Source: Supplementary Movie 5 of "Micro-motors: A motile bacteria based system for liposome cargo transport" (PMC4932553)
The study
The authors mix motile Escherichia coli (strain RP437, grown at 32 °C, suspended in chemotaxis buffer) with ganglioside-containing liposomes of several sizes, and use microscopy and particle tracking to test how the bacteria attach to and move with them.

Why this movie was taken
It accompanies the motility observations, as an example of a bacterium adhered to the cover slip of the closed observation chamber. Single greyscale panel, transmitted light (the methods give an inverted microscope with a 40x DIC objective), no fluorescent marker visible. Whether liposomes were present in this sample is not stated. 150 frames of 145 by 123 pixels; frame interval and scale are not given, and there is no printed clock or scale bar.

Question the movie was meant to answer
How does a bacterial cell adhered to the cover slip behave over time?

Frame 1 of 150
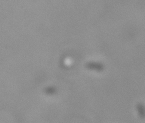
These are Escherichia coli cells, probably RP437, a strain wild type for chemotaxis. Each cell is a rod about 1 µm wide and 2 µm or more long, and it carries several helical flagellar filaments, too thin to resolve here. A proton-driven rotary motor turns each filament. In other work on this species, counterclockwise rotation bundles the filaments and drives a run, while clockwise rotation by one or more motors, promoted by phosphorylated CheY, breaks the bundle and causes a tumble. Chemotaxis buffer typically sustains motility without supporting growth. When the glass holds the body or a filament, the same torque can only rock, pivot or spin the cell, so the movie asks what adhesion leaves free.

At the start, one cell near the centre lies lengthwise in the focal plane as a dark rod, as does another cut off by the field edge. A shorter dark body is probably a tilted or shorter cell. The round bright body with a faint dark ring beside the central rod could be a cell standing on its pole, viewed end-on, or one out of focus; a small liposome cannot be excluded. One frame cannot show which bodies are stuck or whether any motor is turning; a fixed position or a fixed pivot over time would.

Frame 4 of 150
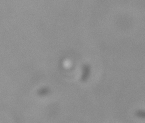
Flagellar torque is probably swinging the central cell around a point attachment. One pole, the one nearer the round bright body, stays put while the other sweeps through about 90°, clockwise as displayed and in same-direction steps. That fixed pivot is what the first note asked for: this cell is held near one pole, not along its length. Either a filament is stuck to the glass, so its motor spins the body, as in classic tethered *E. coli*, or the pole itself sticks and free filaments push. Random Brownian turning would be expected to reverse, though three steps are few.

The shorter cell also turns clockwise, through more than 120°, its body circling a nearby point, so it is probably tethered too. The edge cell reorients, but its sense is unclear. The round body only jiggles, and a faint out-of-focus body moves steadily past, probably unattached. Viewing side is unknown, so the motors' own rotation sense cannot be assigned.

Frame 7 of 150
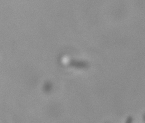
The central cell keeps spinning about the same held pole, most likely on a flagellar motor that is still generating torque. Its free pole swings another 90° or so, again clockwise as displayed in every step, and ends against the round bright body. The total is now about half a turn around one pivot, without reversal. That makes Brownian turning less likely, and steady flow should have aligned the cell like a vane instead of driving it past 180°. A filament stuck to glass and a stuck pole pushed by free filaments both remain possible.

The shorter cell also turns clockwise by about 90° or more, its body following an arc. Two cells sharing one sense would fit motors with the same rotational bias tethered to the same glass. Its rounder outline now suggests that it tilts out of the focal plane.

The bright body has shifted only slightly, and whether the rod touches it or just overlaps it is unclear. Another rod appears at the field edge, too briefly to judge its attachment.

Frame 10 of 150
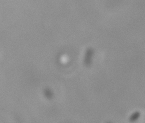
The central cell's motor evidently keeps turning, and the round bright body does not trap it. Around the same held pole, the free pole swings from against that body through another 90° or so, still clockwise as displayed. The total is now about three-quarters of a turn without reversal. The bright body barely shifts as the rod leaves, so the two are not firmly joined; their meeting may have been only brief contact or overlap at different depths. The angular steps are uneven, with the middle one smallest. This could reflect changing drag near the glass or a momentary slowing of the motor; three steps cannot decide.

The shorter cell turns more than 120° in the same sense, and its body follows an arc around one small region. This strengthens the tethering reading. The edge rod comes fully into view while turning clockwise and looks shorter, so it probably tilts; whether it is tethered or swimming remains open.

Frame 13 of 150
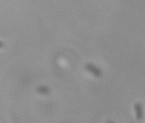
The central cell's tether keeps acting as a low-friction pivot, so its motor has now carried it through roughly one full turn. The same pole stays put while the free pole sweeps another 115° or so, still clockwise as displayed, without reversal. Its successive steps shrink slightly, which could be drag changing with tilt or height; no switching of the motor is evident.

The shorter cell turns about 130° in the same sense, and its body keeps following an arc, as expected if it is tethered away from its centre.

The edge cell pitches out of plane: it shortens to a compact, dark, end-on profile, then lies down again as a rod. It has therefore not been lying flat on the glass, though a loose tether and tumbling in fluid both fit. This end-on cell appears dark, so the bright body, if a cell, probably sits at another height. That body dims and becomes slightly elongated, hinting at a tilting rod, but defocus could contribute and a liposome remains possible.

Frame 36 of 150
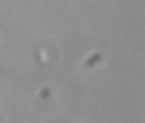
The central cell's motor keeps driving it at an almost unchanged pace, so adhesion has neither locked nor stalled it. It pivots on the same pole and completes a turn in about 12-13 frames, always clockwise as displayed, making 1.8 turns over this interval without reversal. Its steps vary between about 14 and 36° per frame. The shortest comes as the free pole points toward the bright body on the second pass, but the first pass, when that body was nearer, shows no slowing. Ordinary fluctuation near the glass therefore fits better than drag from the bright body.

The shorter cell circles its own fixed point faster, once per 8 frames or so, in the same sense. Different rates argue against a shared swirl of fluid and for independently powered cells; its smaller body probably meets less drag.

The bright body is now clearly elongated and has moved about one rod length away, making an unattached, out-of-focus cell likelier than a liposome or a cell standing on its pole. Part of this shift follows the rod's close pass, so stirred fluid or contact may have nudged it, but drift is possible. The cell at the edge has left, and so has a second one that entered at the opposite edge and tilted end-on, so neither was firmly tethered.

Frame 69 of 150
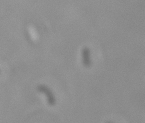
The central cell's drive now falters while its tether holds. The same pole stays fixed, but the free pole hangs for a few frames, slips back about 20° against its usual sense, then resumes clockwise turning at barely half its former pace. A brief motor switch or pause, snagging on the glass and Brownian recoil could each explain this; occasional pauses and reversals are also seen in antibody-tethered E. coli (PMC10381017). The bright body is well away, so its drag cannot be the cause.

The shorter cell still circles its point every 7-8 frames until a newcomer reaches it, so the slowdown is local to the central cell rather than a shared loss of energy. The newcomer, probably swimming, approaches it while changing orientation and tilting end-on. Together they now look like one bent rod, but they are two cells abutting or overlapping, not a dividing cell; whether they stick is open. The bright body keeps wobbling and drifting away, consistent with being unattached.

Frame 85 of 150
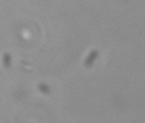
The central cell's slowdown has ended, and its motor again drives a full turn in about 12 frames, clockwise around the same held pole, with no reversal seen. The hesitation was therefore transient. A brief pause or motor switch, or a snag that released, fits better than lasting damage, stalling or tighter adhesion.

The newcomer does not stick to the shorter cell and is not blocked by it. Their outlines stack into one dark body for a few frames, and it emerges on the far side, so it probably passes at a different height. It travels about one and a half body lengths away, repeatedly turning and tilting end-on, probably swimming with a strong body wobble. Its dark contrast then fades as it leaves the focal plane, and bright streaks begin to appear in its place.

The shorter cell slows during this passage and keeps lagging after the two separate: it still circles its point clockwise, but covers only about 220-230° in ten frames, roughly half its earlier pace. Contact alone therefore does not explain the lag; a lasting disturbance of its tilt or tether, or a change in its own motor, is possible. One cell recovers while the other slows, again favouring separate motors over a shared energy loss or flow.

The bright body changes from elongated to compact, strengthening the reading of a loose, tilting cell. Another rod enters and turns at the edge; its attachment is undecided.

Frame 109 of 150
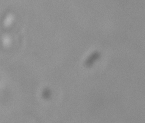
The central cell's attachment and drive are both stable: its motor completes another clockwise turn in about 12 frames around the same held pole, at a fairly even pace without reversal. Since the anchor has not shifted since the previous note, adhesion restricts travel but leaves rotation free. A stuck filament and a stuck pole still cannot be distinguished.

The shorter cell has largely recovered, circling its fixed point clockwise in about 9 frames, near its original 7-8. Its lag was therefore temporary too, which argues against lasting motor damage or tightening adhesion. It still tilts, appearing compact at times.

The cell that had passed over the shorter cell now explains the bright bodies. As it moves on it almost vanishes, then reappears bright, still flipping between rod and compact spot, so one loose, tilting cell can look dark or bright depending on its height. This makes the original bright body very probably a cell on the same side of focus, not a liposome. The former newcomer then overlaps that original body near the edge and most likely continues past it in the same direction, leaving the more diffuse original behind. They separate again, so neither division nor lasting attachment is needed. The dark edge rod tilts end-on and passes almost out of view, so it was probably unattached.

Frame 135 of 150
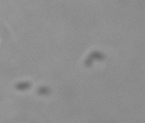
The adhered cells keep the same state: held at one point, still powered. The central cell's motor carries it through nearly another full clockwise turn in 12 frames around the pole held since the start. The anchor has not crept, so attachment continues to cost it travel, not rotation.

Its bent outline is probably not a bent cell. A compact dark body, likely a short or tilted cell, crosses the fluid at a steady 0.4 rod lengths per frame until it meets the free pole. The rod then turns only about 55° in three frames, where 85-90° is usual, while the body's path bends sideways along the sweep of the pole at unchanged speed. Slowing and deflection together suggest physical contact at the same height, with the motor working against extra load, though fluid coupling at close range could do the same. The rod keeps turning throughout, and adhesion between the two is not shown.

The shorter cell has fully regained its pace, circling its point clockwise about every 7 frames. A darker newcomer approaches it while alternating between rod and end-on views. Both newcomers advance in a similar direction, so flow could contribute to their travel alongside swimming; the bright body shifting the other way argues against one uniform current.

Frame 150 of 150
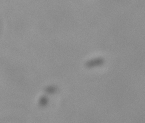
The central cell ends the movie as it began, pinned at one pole and spinning on a powered motor. It makes just over one further clockwise turn in 15 frames without a visible reversal. Its only backward motion in the whole movie is the earlier slip of about 20°, although tethered E. coli with working chemotaxis can pause and reverse (PMC10381017); a short recording could simply have missed switches. Whether filament or pole is stuck remains unresolved.

The compact body did not adhere: it runs just outside the free pole for a few more frames, then leaves on a straight path at the same speed as before the meeting, about 0.4 rod lengths per frame. The rod's turning returns toward its usual pace. Holding speed through a deflection, while neighbours move far more slowly, favours a short, self-propelled cell, but a body carried by flow at another height cannot be excluded.

The shorter cell first circles at its fast pace, then slows to roughly half once the dark newcomer abuts it. Added drag or contact is a simple explanation here, but its earlier lag outlasted the passing cell, so the two slowdowns need not share a cause. The newcomer keeps turning and edging past, far slower than the compact body, so uniform flow is unlikely, and sticking is not shown.

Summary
E. coli* cells turn flagellar motors with proton flow. When the glass holds one point of a cell, that torque probably spins the body instead of propelling it. The central cell stays pinned near one pole throughout. Its free pole sweeps clockwise as displayed, about once per 11–13 frames, making just under eleven turns in all. The one clear interruption falls at about frames 56–73: the free pole hangs, slips back about 20° near frames 59–61, then resumes at half pace. That cycle takes about 25 frames, and the pace then recovers. A smaller slowing comes near frames 131–134, when a compact body meets the free pole.

The shorter cell circles its own point in the same sense, usually every 7–9 frames. It lags from the passage of a newcomer, near frames 68–75, until about frame 87, and again near the end, when a second newcomer abuts it. Other cells tilt and leave, so they were not firmly held. The first newcomer turns from dark to bright as it leaves focus, so the bright bodies are very probably loose cells at another height. Real times are unknown because no frame interval is given.

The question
The movie answers this partly. An adhered cell keeps its place but not its orientation: it rotates persistently about one held pole, pauses once and recovers. Frames 1, 10, 36, 109 and 150 show the same pole held in different orientations, and every turn between them goes the same way apart from the interruption in frames 56–73. Persistent direction and different rates in two cells favour motor drive over Brownian turning or flow.

The movie does not show how the cell attached, whether a filament or the pole is stuck, or the speed in hertz. Two held cells cannot represent the population. Liposomes, if present, are not identifiable, so it says nothing about their effect.

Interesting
1. The central cell reverses only once, briefly. This could be a motor switch, a snag or elastic recoil. I am confident of the backward slip but not its cause. Timed high-speed recording of wild-type cells beside a *cheY* deletion, whose motors turn only counterclockwise in the RP437 background (PMC6153309), would test switching; similar slips in the mutant would favour snagging or recoil.

2. Both held cells turn in the same sense, with no sustained reversal seen. This could reflect a shared counterclockwise motor bias, or pushing by free filaments near glass. The shared sense is clear but rests on two cells, and an unknown, possibly short, duration may explain the rare switching. Labelled filaments, a known viewing side and longer recordings would separate these.

3. Both held cells slow when another body meets them. The central cell slows briefly and the body is deflected, as expected from contact or close fluid coupling. The shorter cell slows twice, but its first lag lasts about ten frames after the visitor has moved off, so drag alone does not explain it. I am moderately sure of the association but not of its cause. Bringing a trapped cell or bead to measured distances from a tethered cell would test it.

